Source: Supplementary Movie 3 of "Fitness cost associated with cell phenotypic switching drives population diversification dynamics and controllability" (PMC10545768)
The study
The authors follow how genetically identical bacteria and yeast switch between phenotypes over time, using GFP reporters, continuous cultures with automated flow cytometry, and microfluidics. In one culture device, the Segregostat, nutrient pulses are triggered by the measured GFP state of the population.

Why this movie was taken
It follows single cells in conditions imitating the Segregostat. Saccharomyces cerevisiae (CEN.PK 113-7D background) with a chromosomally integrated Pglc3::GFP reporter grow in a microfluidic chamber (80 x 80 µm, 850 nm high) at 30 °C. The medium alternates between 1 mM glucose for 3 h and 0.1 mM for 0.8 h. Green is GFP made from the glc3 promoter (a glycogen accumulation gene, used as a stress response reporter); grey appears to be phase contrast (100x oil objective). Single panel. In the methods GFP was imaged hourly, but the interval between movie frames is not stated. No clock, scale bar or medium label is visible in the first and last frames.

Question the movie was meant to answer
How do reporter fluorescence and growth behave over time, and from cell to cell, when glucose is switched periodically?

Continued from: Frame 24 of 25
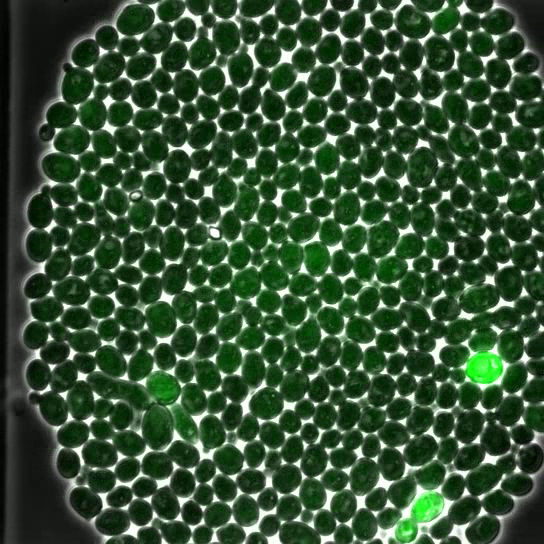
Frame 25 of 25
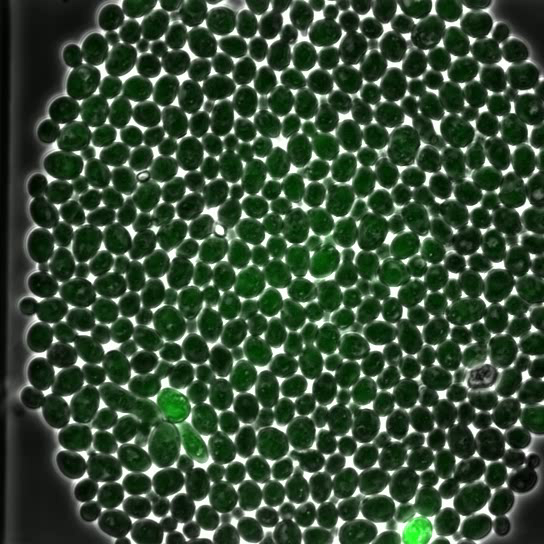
The most strongly expressing cell dies in this interval, while the population leaves its sixth pulse and keeps growing. This cell turns from smooth, round and intensely GFP-bearing into a granular ghost of about half its former area with almost no GFP. Its membrane probably ruptured, letting soluble GFP leak out and wash away. Switching off Pglc3 would leave stable GFP behind, and bleaching should not spare the former partner, which stays bright. A large round, probably vacuolar body had occupied much of the cell for several frames, so it may have been failing before it burst. The companion has been carried out of view.

This revises my reading of the brightest cell as simply a lasting, slow-growing stress state: its expression may have marked damage or decline. One death cannot show that high expression causes harm, and the surviving partner shows that the two are not tightly coupled.

Elsewhere cells move about 10% farther apart and GFP eases by about a fifth. The upper cell of the left-rim pair instead keeps the high level gained in this pulse or rises slightly, and the narrow cell beside it brightens clearly, while the pair's lower cell stays dim. New high expressers can therefore probably arise as others are lost, though whether these stay high is unknown.

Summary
These clonal yeast balance growth against preparing for starvation. From other work, falling glucose lowers protein kinase A activity, letting Msn2/4 induce genes such as GLC3; refeeding reverses this, and growth dilutes stable GFP.

The population began mostly dim, proliferating and losing GFP (frames 1–3). It then fired six modest Pglc3 pulses, near frames 4, 8, 12, 15, 19 and 23. Their average spacing of 3.8 frames matches the 3.8 h medium cycle if frames are hourly, making the movie about 24 h. Expansion slowed as pulses began, from the first one onward, then resumed, often with new buds. GFP faded in each recovery and did not build up across the population. Rim cells were dimmer than interior cells but rose by about the same proportion.

A few cells behaved differently. Two at the margin stayed far brighter through every trough, growing little; one carried a small GFP-bearing companion, probably an undivided bud, for about 20 frames. The brightest apparently died between frames 24 and 25. A large cell near the left rim nearly doubled its GFP in the sixth pulse and kept it, and a narrow neighbour then brightened.

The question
The movie answers this partly. Most cells raise GLC3 expression together and briefly in each cycle, then lose the reporter and keep dividing (frames 4–6, 8–10, 12–14, 15–18, 19–22, 23–25). Growth slows only briefly: the layer stretches about 2–6% in frames 3–4, 10–11, 14–15, 18–19 and 22–23, against roughly 10% or more in most other steps; around the second pulse the slowing is weaker. Dilution is not the whole of the loss. Just before most rises GFP falls by about a quarter to a third in one frame, more than growth explains, and non-growing bright cells often dip too, so turnover, bleaching or a focus change adds to the swing. Cells share timing but not level: round interior neighbours and large left-rim cells stay above others and leave late (frames 13, 17, 20), while two margin cells stay high from frame 1 to at least frame 24. Unmarked medium and an unstated interval leave the link to glucose inferred. The study's companion movie at constant 1 mM supports it: there the average GFP shows no shared pulses, only a gradual late rise, and cells are much patchier, though that movie's starting state and display scale may differ.

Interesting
The brightest cell became a shrunken, GFP-poor ghost (frame 25). Its high expression may have marked damage, or severe stress may have preceded death. In ageing mother cells the stress chaperone Hsp104-GFP also rises before death (PMC3493551). Rupture is fairly likely; any link to expression is weak, from one cell. Propidium iodide with many tracked cells, plus forced GLC3 induction, would test marker against cause.

Two elongated cells grow from the junction of the large left-rim pair (frames 14–25), probably as buds. The pair could be replicatively old mothers, or their buds could be delayed in switching from tip growth to rounding. This is a guess, since lineage is unproven here. Bud-scar staining and mother-trapping devices would test it.

Tiny buds appear after some growth pauses (frames 13, 17, 24), so refeeding may release cells held in G1. Confidence is low to moderate, because ongoing asynchronous division also makes buds. Imaging every few minutes with a Whi5 reporter, compared with constant glucose, would show whether cells wait and restart together.

